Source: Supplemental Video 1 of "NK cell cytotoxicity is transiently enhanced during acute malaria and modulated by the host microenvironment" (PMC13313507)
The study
The authors sort NK cells from the blood of patients with Plasmodium falciparum malaria, sampled at the acute infection and later after treatment, and film them with human target cells in microwell chips to learn whether, how and how fast they kill.

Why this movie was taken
It is an example of how the reporter is read. The targets are A498 kidney carcinoma cells expressing GFP (green) and mCherry (red), both held in the cytoplasm, so an intact cell has a yellow cytoplasm and an unstained nucleus. Granzyme B cleavage frees mCherry and caspase-8 (death receptor pathway) cleavage frees GFP; the freed protein can diffuse into the nucleus. NK cells are unlabelled and relatively small. Panels: left, GFP+mCherry fluorescence; middle, brightfield; right, merge. Wide-field microscope, 10x objective, one image every 5 min; printed clock 00:00:00 to 00:45:00 (h:min:s). No scale bar. Donor, time point and stimulation of this clip are not stated.

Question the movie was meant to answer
What happens to target cells in the presence of an NK cell, when, and what does the reporter show in each cell?

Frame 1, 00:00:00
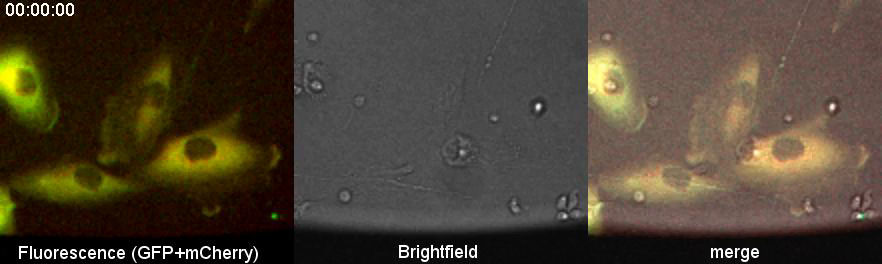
The A498 carcinoma cells here are spread, adherent targets that report which killing route reaches their cytosol. An NK cell can kill in two ways. It can form a synapse and release perforin and granzymes, or it can engage death receptors through ligands such as FasL or TRAIL, which activates caspase-8. Granzyme B activity would free mCherry and caspase-8 activity would free GFP. Either freed protein could then enter the nucleus, so the nucleus is the readout and its colour balance indicates the protease.

At the start, neither protease has detectably acted. The targets are flat, with GFP and mCherry together in the cytoplasm and dark nuclei, so the reporter is still tethered and the membranes are apparently intact. Expression varies: the target in the middle is much dimmer, so its nucleus will be harder to read.

The NK cells are probably among the small unlabelled bodies. One elongated body is wedged between the foot of the dim target and the edge of the elongated target, another lies at the lamella of the bright target, and two or three sit over the upper-left target. Earlier contact is unknown and no synapse can be resolved. The large granular, non-fluorescent cell at the tapered end of the bright target is about three times as wide as the small round bodies, too big for a lymphocyte; it is probably an already dead target that has lost its reporter.

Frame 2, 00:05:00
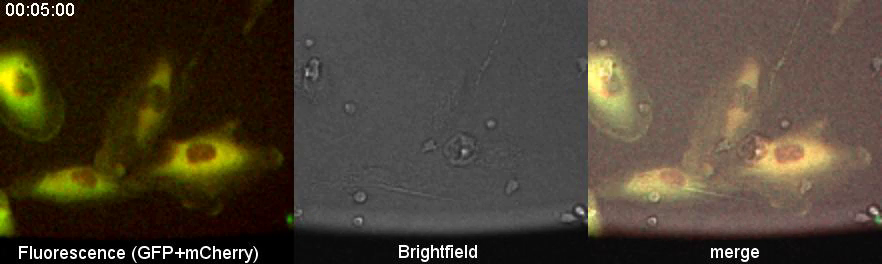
Granzyme B has become active in the cytosol of two targets. In the bright target and in its elongated neighbour, the dark nuclei have filled with mCherry (from about 0.3 to 0.6 and 0.8 of the cytoplasmic level) while nuclear GFP has barely risen. This points to the granule route: perforin probably let granzyme B in, and it cut mCherry loose to diffuse through the nuclear pores. Caspase-8 activity is not clearly detectable. The upper-left and dim targets' nuclei stay dark in both channels, arguing against a general rise in red signal. Lymphocyte-sized bodies still sit on the upper-left target, so contact alone has not produced a detectable hit there.

Both hit cells keep their cytoplasmic fluorescence, so their membranes have not grossly ruptured. The elongated neighbour has drawn in its tapered ends, perhaps an early loss of spreading.

The small unlabelled cells have rearranged as crawling lymphocytes would. The body wedged against the elongated target has gone, and an angular one now lies nearby over the dim target. Another angular body now lies on the lamella of the bright target. Each is a plausible attacker, but the contacts that delivered granzyme B fell between frames and cannot be assigned.

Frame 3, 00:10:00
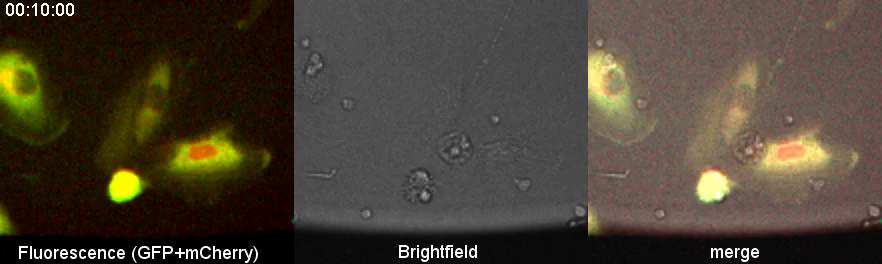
The elongated target has gone from protease activity to structural collapse within one interval. It has let go of the substrate and contracted into a compact ball with a bumpy, probably blebbing surface, leaving a thin remnant where its far end had been spread. Granzyme B, and probably the caspases it activates, would dismantle adhesions and drive actomyosin contraction; in HeLa cells caspase-3 activity follows granzyme B by about 6 min [PMC6092488]. Its fluorescence looks brighter because the cytoplasm is now thicker, and its retention argues for apoptosis-like death without gross lysis. The near-saturated signal now hides its nucleus.

The bright target is at an earlier stage: its nucleus now holds slightly more mCherry than its cytoplasm, so granzyme B cleavage is far advanced. Nuclear GFP has also risen, to a little over half the cytoplasmic level. The cell is contracting, and out-of-focus cytoplasm above and below the nucleus could explain this, so it is not clear evidence of caspase-8, though weak activity cannot be excluded. The dim and upper-left targets show no convincing hit.

A small round body now touches the collapsed cell, and the angular body still lies on the thin trailing lamella of the bright target. Both are lymphocyte-sized, so they are the better NK candidates; a bleb could mimic the first.

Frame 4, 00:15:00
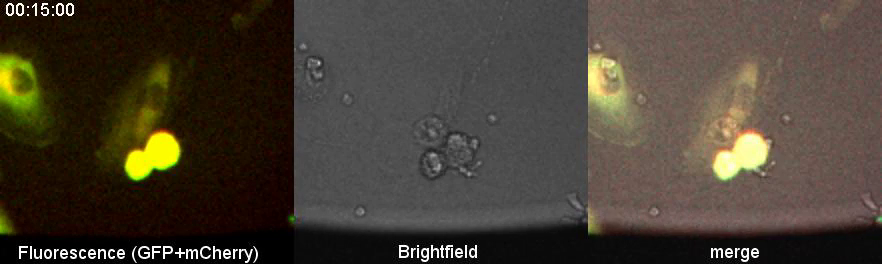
The bright target has now followed its neighbour into collapse. Between 10 and 15 min it released its whole spread footprint and contracted into a ball, 5 to 15 min after mCherry first entered its nucleus; the neighbour took under 10 min. The same sequence in two cells supports granzyme B activity leading to adhesion loss and actomyosin contraction, probably helped by caspases. Both balls keep strong GFP and mCherry, so neither has grossly lysed, but saturation hides their nuclei and late caspase-8 activity cannot be excluded. The opposite colour fringes on both look like channel offset, not protein sorting.

The collapse has rearranged the neighbourhood. The bright target drew in toward its tapered end, where the non-fluorescent granular cell had been, and that cell now lies over the dim target, probably pushed there. The first ball has moved about one ball diameter and now abuts the second, perhaps pulled by a remaining tether. An irregular body now projects from the edge of the larger ball. It carries no reporter signal beyond the ball's glow, so it is not a cytoplasm-filled bleb; it may be the unlabelled angular cell that lay on this target's lamella, or an emptied retraction remnant.

The dim and upper-left targets remain spread, without convincing nuclear mCherry.

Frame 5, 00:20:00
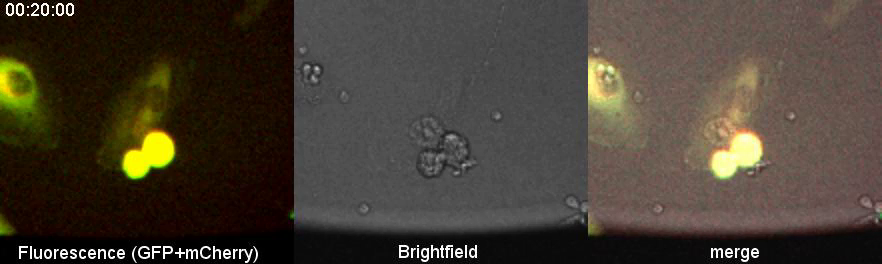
The two collapsed targets have reached a plateau. Neither collapses further nor visibly dims over these 5 min, so their membranes still retain GFP and mCherry, at least 10 min after the first cell rounded. That fits an apoptosis-like death with delayed loss of membrane integrity, rather than immediate perforin lysis, although saturation could hide a slow leak. The balls remain pressed together and move slightly as a pair.

The irregular body at the larger ball has changed shape and now lies mostly along its lower edge, still without reporter signal of its own. An NK cell crawling over a spent target would do this, but an emptied retraction remnant could too.

The dim target remains spread despite touching the dying cells. Its nucleus has become somewhat less dark, but in GFP and mCherry alike, which is not the mCherry-first pattern of the two hit cells.

The upper-left target also stays spread. The small bodies over it, present since the start, have rearranged into a rounded cluster of about three lymphocyte-sized cells. Its nucleus is as dark as at the start in both channels. Prolonged proximity to lymphocyte-sized cells has therefore not produced a detectable granzyme B hit here, although whether they truly touch the target cannot be told.

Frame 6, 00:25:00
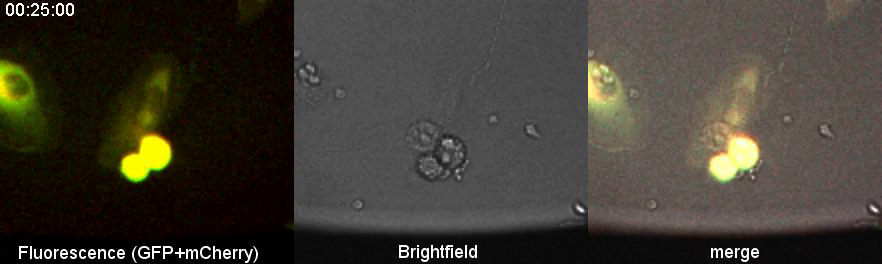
The two collapsed targets remain in the sealed, post-contraction state: neither visibly dims, so the first has now held its GFP and mCherry for at least 15 min after rounding. This further favours apoptosis-like death over early lysis, although saturation still hides slow leakage and the nuclei.

The irregular material at the larger ball now appears as small beads along its lower edge. The beads look more like fragments than one crawling NK cell, but they show no reporter signal of their own, so cytoplasm-filled blebs are unlikely and emptied remnants or small unlabelled bodies remain possible. A small, angular unlabelled body has meanwhile appeared in open space beyond the pair. Its size and shape fit a motile lymphocyte, but its origin was not captured and it touches no target.

The dim and upper-left targets stay spread. The upper-left nucleus is still dark. The dim cell's nucleus is filling in, to just over half the cytoplasmic level in both GFP and mCherry. A matched rise fits a thickening cell, or scattered light from the bright balls, better than selective granzyme B cleavage. Contact with dying neighbours has not visibly triggered the dim cell's collapse. The pair's slight shift is largely shared by the field, so it is not cell movement.

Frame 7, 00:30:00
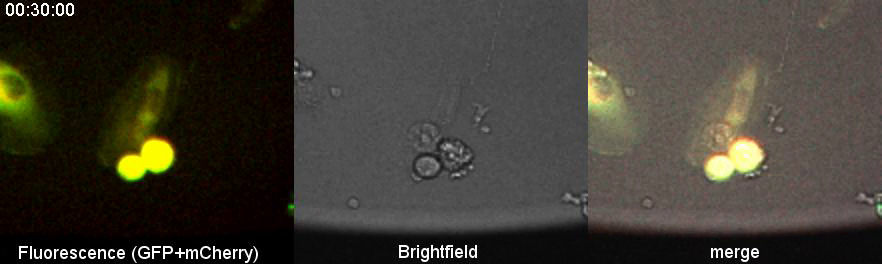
The two hit targets stay dead but sealed. Both balls keep their GFP and mCherry, so the first has now held its contents for about 20 min after rounding, with slow leakage still hidden by saturation. Their surfaces are still changing: the smaller ball looks smoother with a clean rim, while the larger has become more irregular and granular. This probably reflects blebbing subsiding in the first cell to die and continuing in the second, although a focus change could contribute.

The clearest activity is among the unlabelled small cells. The angular body has apparently crossed more than one rounded-target diameter to join the small round body nearby, forming an irregular, elongated cluster. That speed and shape change fit a crawling lymphocyte, probably an NK cell, but identity cannot be tracked across 5 min. The cluster lies near the dim target's side without clear contact.

The dim and upper-left targets remain spread. The small bodies that have lain over the upper-left cell since the start are shifting toward its far side, leaving its nucleus clear and still dark: about half an hour of close association has brought no granzyme B signal there. The dim cell's nucleus continues to lose contrast in both channels together.

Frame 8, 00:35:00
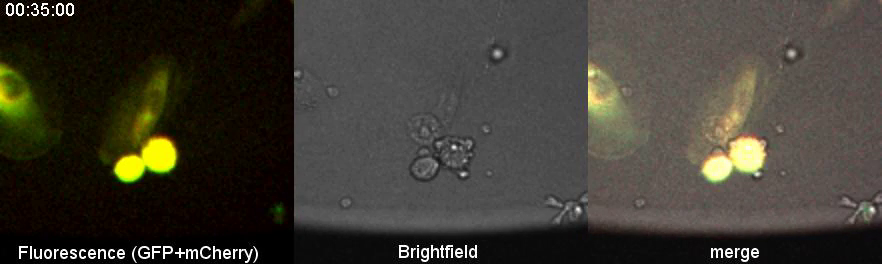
The two dead targets have begun to come apart. Their outlines overlapped 5 min ago and now meet only at the edge, with the centres farther apart while the neighbouring dim target has hardly moved. Loss of adhesion, or pushing by material bulging between them, would do this.

The larger one is still changing its surface: distinct round knobs now stud its rim in brightfield, about 20 min after it contracted. This fits continued apoptotic blebbing, in which cortical contraction pushes membrane outward where it has detached from the cortex. The fluorescent outline stays smooth, however, so the knobs hold little reporter, and some, such as the bright bead at its lower edge, may be small unlabelled bodies. The smaller ball keeps a smooth dark rim, slightly oval, with one rounded bulge facing the granular cell. Both keep strong GFP and mCherry, the first for about 25 min after rounding, so there is still no gross lysis.

The small unlabelled cluster beside the dim target has dispersed. A round body now sits farther up and a smaller one remains nearer the ball. Lymphocytes separating and moving on would do this, but the round body may be floating and its origin was not captured.

The dim target remains spread, its nucleus now about two-thirds as bright as its cytoplasm in both channels; the upper-left nucleus remains dark. No third granzyme B hit is evident.

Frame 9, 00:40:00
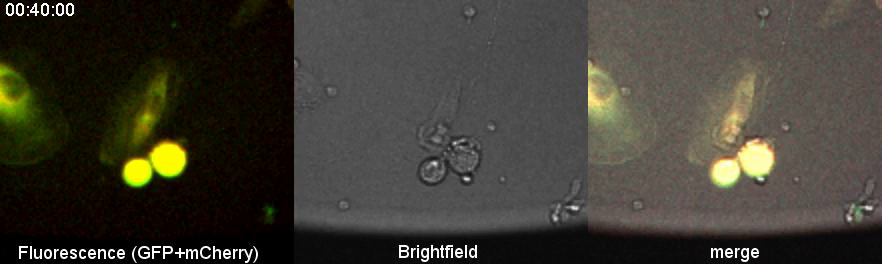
The two hit targets remain dead but sealed, and they are now only loosely held. Both keep strong GFP and mCherry, the first for about 30 min after rounding, with slow leakage still hidden by saturation. The smaller ball is round and smooth, while the larger has fewer distinct knobs and a rougher, beaded rim. Blebs probably continue to form, retract or shed, although focus may contribute; the bright bead at its lower edge persists and could instead be a small attached cell. The pair has moved together by about a third of a ball diameter relative to the dim target, which stayed in place, so this is real displacement and fits lost adhesion.

The non-fluorescent granular cell has changed most, from a round body to a crumpled, angular one over the dim target's end. Passive deformation of a dead cell tugged by the moving pair is likely, but a lymphocyte crawling over it is possible.

The dim and upper-left targets stay spread. The upper-left nucleus is dark; the dim nucleus remains partly filled in both channels, without an mCherry excess. The round body above the dim target has left its position; a similar one lies farther away, but drifting and crawling cannot be distinguished.

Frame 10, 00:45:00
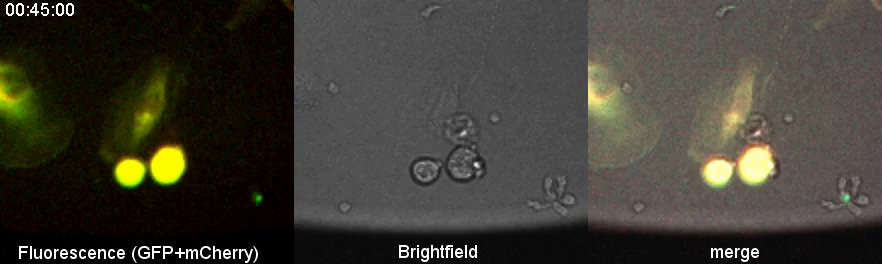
The two hit targets end the movie dead but sealed, and they have now separated. The smaller ball has moved sideways and the larger away from the dim target, opening a clear gap while nearby cells stay put, which fits lost adhesion. Both retain strong GFP and mCherry, the first for about 35 min after rounding. The larger is slightly oval, with beads gathered along one side, either persisting blebs or an attached small cell.

The non-fluorescent granular cell has rounded up again and shifted about one cell diameter to the dim target's other side. That fits a loose, dead cell carried along better than a lymphocyte crawling over it.

Small unlabelled cells remain active: one at the field's edge is now crescent-shaped, and a distant cluster has extended lobes, as motile lymphocytes would.

The upper-left target stays spread with a dark nucleus. The dim target is still attached, but its nucleus has nearly lost its contrast, reaching about three-quarters of the cytoplasmic level in GFP and mCherry alike, while the cytoplasm beside it has brightened. The cell may be thickening; release of both proteins cannot be excluded, but there is no selective granzyme B or caspase-8 pattern.

Overall, two targets show granzyme B activity followed by collapse, within 10 min in one and 5 to 15 min in the other, without clear early caspase-8 activity; the killer was never identified.

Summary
NK cells can kill by delivering perforin and granzymes, or through death receptors that activate caspase-8. The reporter in the A498 targets separates these routes by whether mCherry or GFP enters the nucleus. At 0 min the targets were spread, with intact reporter and dark nuclei. By 5 min two central targets had nuclear mCherry while GFP stayed mainly cytoplasmic, so granzyme B was active in both; perforin probably admitted it. The elongated target had collapsed into a ball by 10 min, and the brighter one by 15 min. Granzyme B, probably with downstream caspases, would dismantle adhesions and drive actomyosin contraction. Both balls kept strong GFP and mCherry to 45 min, so neither grossly lysed, although saturation could hide slow leakage. Their surfaces kept changing, and from 35 min they came apart as if loosely attached. The upper-left target remained spread with a dark nucleus although lymphocyte-sized cells lay over it for about half an hour. The dim target also stayed attached, but its nucleus gradually filled in with GFP and mCherry equally, which is not a selective protease signal. Small unlabelled cells changed shape and position. A large, granular, non-fluorescent cell beside the targets was probably an earlier dead target, not an NK cell.

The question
Partly answered. Two targets died in an apoptosis-like way, with granzyme B activity before visible collapse. The key frames are 0 min (dark nuclei), 5 min (mCherry in both nuclei), 10 min (one nucleus with more mCherry than its cytoplasm, the other cell already round) and 15 min (both round). Cleavage became detectable between 0 and 5 min, and collapse followed within 10 min in one target and 5 to 15 min in the other. No clear early caspase-8 signal was detected: nuclear GFP in the bright target rose at 10 min, but much less than mCherry and while the cell was contracting. Saturation hides the nuclei after rounding, so later activity is untested. Two other targets were still attached at 45 min, one with an ambiguous nucleus; a target at the field's edge left view. Small unlabelled bodies lay at or near both hit targets at 0 to 10 min, but no synapse was resolved and none can be named the killer, so attributing death to a particular NK cell rests on the experimental design.

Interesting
1. Two neighbouring targets became granzyme B-positive within the same 5 min, yet collapsed in different intervals, while the upper-left target under several small cells was spared. One NK cell may have hit both, or two may have acted; the delay could reflect granzyme dose or adhesion strength. In HeLa cells, caspase-3 activity follows granzyme B by about 6 min [PMC6092488], a delay that would fit within these bounds. The near-synchrony is clear, the cause is not. Labelled NK cells imaged every 10 to 20 s with a degranulation marker would test this.

2. The dead targets kept their fluorescence for at least 30 min after rounding, while their surfaces continued to change. This probably reflects caspase-driven blebbing with delayed membrane failure. In another clip of this study, a rounded target held its fluorescence for over an hour and then faded over about another hour, leaving a granular body, so loss would be visible once it happened. I am confident of retention, less so of blebbing, because the brightfield knobs hold little reporter and some may be small attached cells. A membrane-impermeant DNA dye, lower exposure, labelled NK cells, and caspase or ROCK inhibitors would test it.

3. A small spot with GFP-channel but little mCherry signal accompanies the cluster of unlabelled cells at the edge of the well in at least eight of the ten images. It could be target material taken up by lymphocytes, or autofluorescent debris; confidence is low. Targets without reporter, NK membrane labelling and confocal imaging would distinguish these.

